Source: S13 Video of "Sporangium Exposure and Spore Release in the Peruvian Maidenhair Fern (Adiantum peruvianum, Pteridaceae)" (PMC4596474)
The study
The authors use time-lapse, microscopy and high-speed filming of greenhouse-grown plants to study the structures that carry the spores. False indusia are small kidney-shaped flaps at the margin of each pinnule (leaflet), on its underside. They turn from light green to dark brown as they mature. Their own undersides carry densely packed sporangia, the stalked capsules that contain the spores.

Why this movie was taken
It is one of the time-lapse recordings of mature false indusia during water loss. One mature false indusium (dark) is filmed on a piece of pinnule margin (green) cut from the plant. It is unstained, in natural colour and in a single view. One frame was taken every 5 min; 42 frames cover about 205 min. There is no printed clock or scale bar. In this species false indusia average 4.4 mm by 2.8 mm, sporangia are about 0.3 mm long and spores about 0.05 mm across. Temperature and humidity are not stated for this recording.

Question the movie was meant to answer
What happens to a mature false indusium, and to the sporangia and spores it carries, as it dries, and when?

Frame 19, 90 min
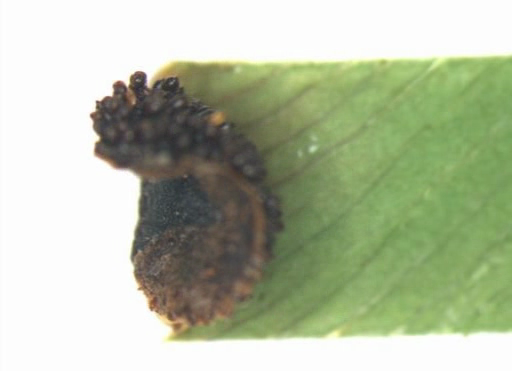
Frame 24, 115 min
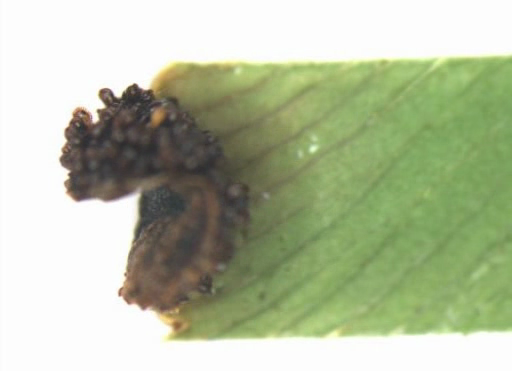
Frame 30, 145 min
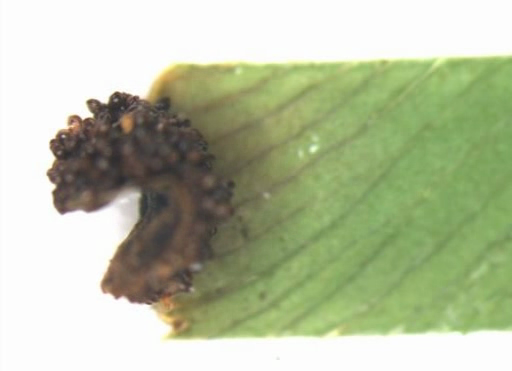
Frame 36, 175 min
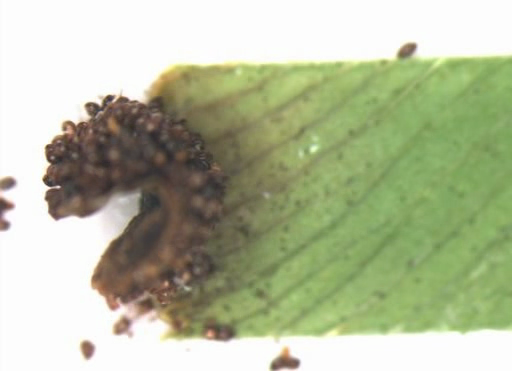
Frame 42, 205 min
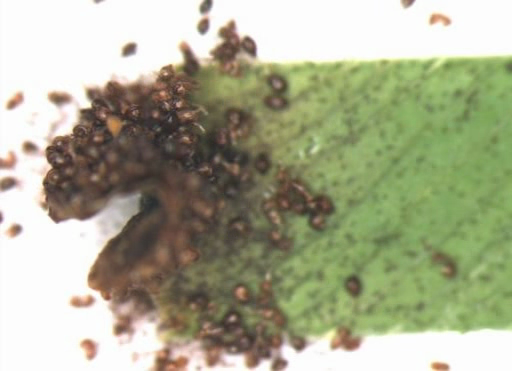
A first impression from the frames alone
Fallen sporangia are rearranged after landing, suggesting a second firing step. A tight group of capsules lies off the leaf corner at 155 min. By 160 min it has loosened and one body sits farther away, and by 175 min most of the group is gone from that spot although the leaf piece is still. Other landed bodies on the lamina also change place between 190 and 205 min. A detached capsule may still hold a tensioned annulus, land, keep drying and then snap, giving two-stage dispersal: the capsule first, the spores later. Impacts from new arrivals or air currents could also move them, and the farther body could be a new arrival.

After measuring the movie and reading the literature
One fallen fern capsule opened after landing
One of five fallen fern spore capsules that could be followed alone lay closed and still for about 40 minutes and then appeared open and paler on the same spot, which fits the authors' own suggestion that fallen capsules may still fire.

What is missing comes first. One frame per 5 min cannot show a capsule snap, and the one check for thrown spores was negative. The finding rests on one capsule, whose opened state appears only in the last frame.

As the false indusium of this fern dries and curls open, its capsules throw spores; here many capsules also fall whole. The first reader saw a small group at the leaf corner change and asked whether fallen capsules might still be loaded.

The rearrangement is real. The leaf piece moves 0.3 px or less, while the group goes from about four bodies at 155 min to about three at 160-165 min, and one is left in the corner by 170 min. But the group is blurred and joined to the indusium by pale strands, so it may be partly hanging. Dropping, or knocks from the shedding end above it, explain it better than firing.

Better evidence is the 'farther body' itself. It arrives closed and dark by 160 min on blank background and moves 0.26 px or less per interval to 200 min. A corner projection shows from about 175-180 min. At 205 min it is a paler, concave, orange form on the same spot: optical density falls 22.8%, and its colour step is 17.3 against 4.8 or less in every other tracked interval. Fig 2 shows full sporangia dark and empty ones orange-brown.

Counts are small. Of five dark bodies followed alone on blank background, one opened; the other four were watched for only about 10-30 min. None of four orange, C-shaped bodies moved more than 0.75 px, which argues against air currents. Against the reading, an orange body about 50 px away shifted 1.6 px in the same interval as the opening, and a landed body in S3, capsule or debris, stayed unchanged for about 295 min. A leaf-edge pair that shifted by about one capsule length, with one member turning orange, fits firing but could have slipped.

So one landed capsule very probably opened. A tension-driven snap is the likely mechanism, untested; throwing of spores is untested. Nothing here shows how common it is.

The paper already offers the idea: 'Scattered whole sporangia may even propel spores from their landing places', citing this movie only for detachment. None of the figures viewed shows it. A review lists ejected sporangia as a release route without delayed opening in the passages read. What remains new is one observed, timed case, and the inference that this capsule was not freed by its own relaxation, since it arrived closed. High-speed filming of fresh, shielded capsules would settle it.

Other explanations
1. Knocked by arrivals or by neighbours firing. Corner group: about 50%; it lies under the shedding end. A: about 12%. A nearby orange body changed in the same interval, which favours a shared disturbance, but no new body lies within about 45 px of A, and a knock alone would not explain the colour change unless A was turned over.
2. Corner group hanging by stalks or stuck to the drying margin, then dropping. For: blur and pale strands. About 35%, overlapping rival 1.
3. Air currents. Against: 0 of 4 orange C bodies moved more than 0.75 px. Under 10%.
4. A turned over or replaced by another body. Against: overlap 0.63 and the corner projection persists. No later frame to check. About 8%.
5. Slow gaping on drying, no snap. For: projection from about f36-37 shows slow change. Against: the main change falls in one 5 min interval. About 15%.
6. Drift, refocus or codec artefact. Against: registration, steady neighbours. About 1%.

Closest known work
PMC4596474 (opened): same species and movie. Same: whole capsules detach, and may fire from where they land. Left as new: one landed capsule seen to go from closed to open in this movie, with times.
PMC12407044 (opened at keyword passages): review listing ejection of sporangia (Conant 1978; Koller and Scheckler 1986) and cavitating annuli as separate release routes. Nothing on delayed opening on the ground in the passages read; the cited works were not opened.
PMC4759797 (Llorens 2016): tried, not in the collection.
Six searches gave no closer title or abstract. The search covers open papers only; older fern literature was not reachable.

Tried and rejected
- Stage drift: excluded.
- Spore halo round A after opening: none on the testable left side. Against, not decisive.
- Dark versus orange bodies as a control: 1 of 5 dark opened, 0 of 4 orange moved. Too few for a statistical claim.
- OD alone as the marker: rejected, because other bodies vary by up to +13 to +18.7% at edges or in pairs. Colour, outline and OD together single out A; its R-G step of 17.3 compares with 4.8 or less in every other tracked interval.
- Repeat in S1, S2, S3: none.
- (385,268) to (352,285): identity not established.
- A contrast between A's partial opening (about 20 min) and the 19 s in tweezers: dropped as a claim, since the projection is not shown to be the stomium crack.

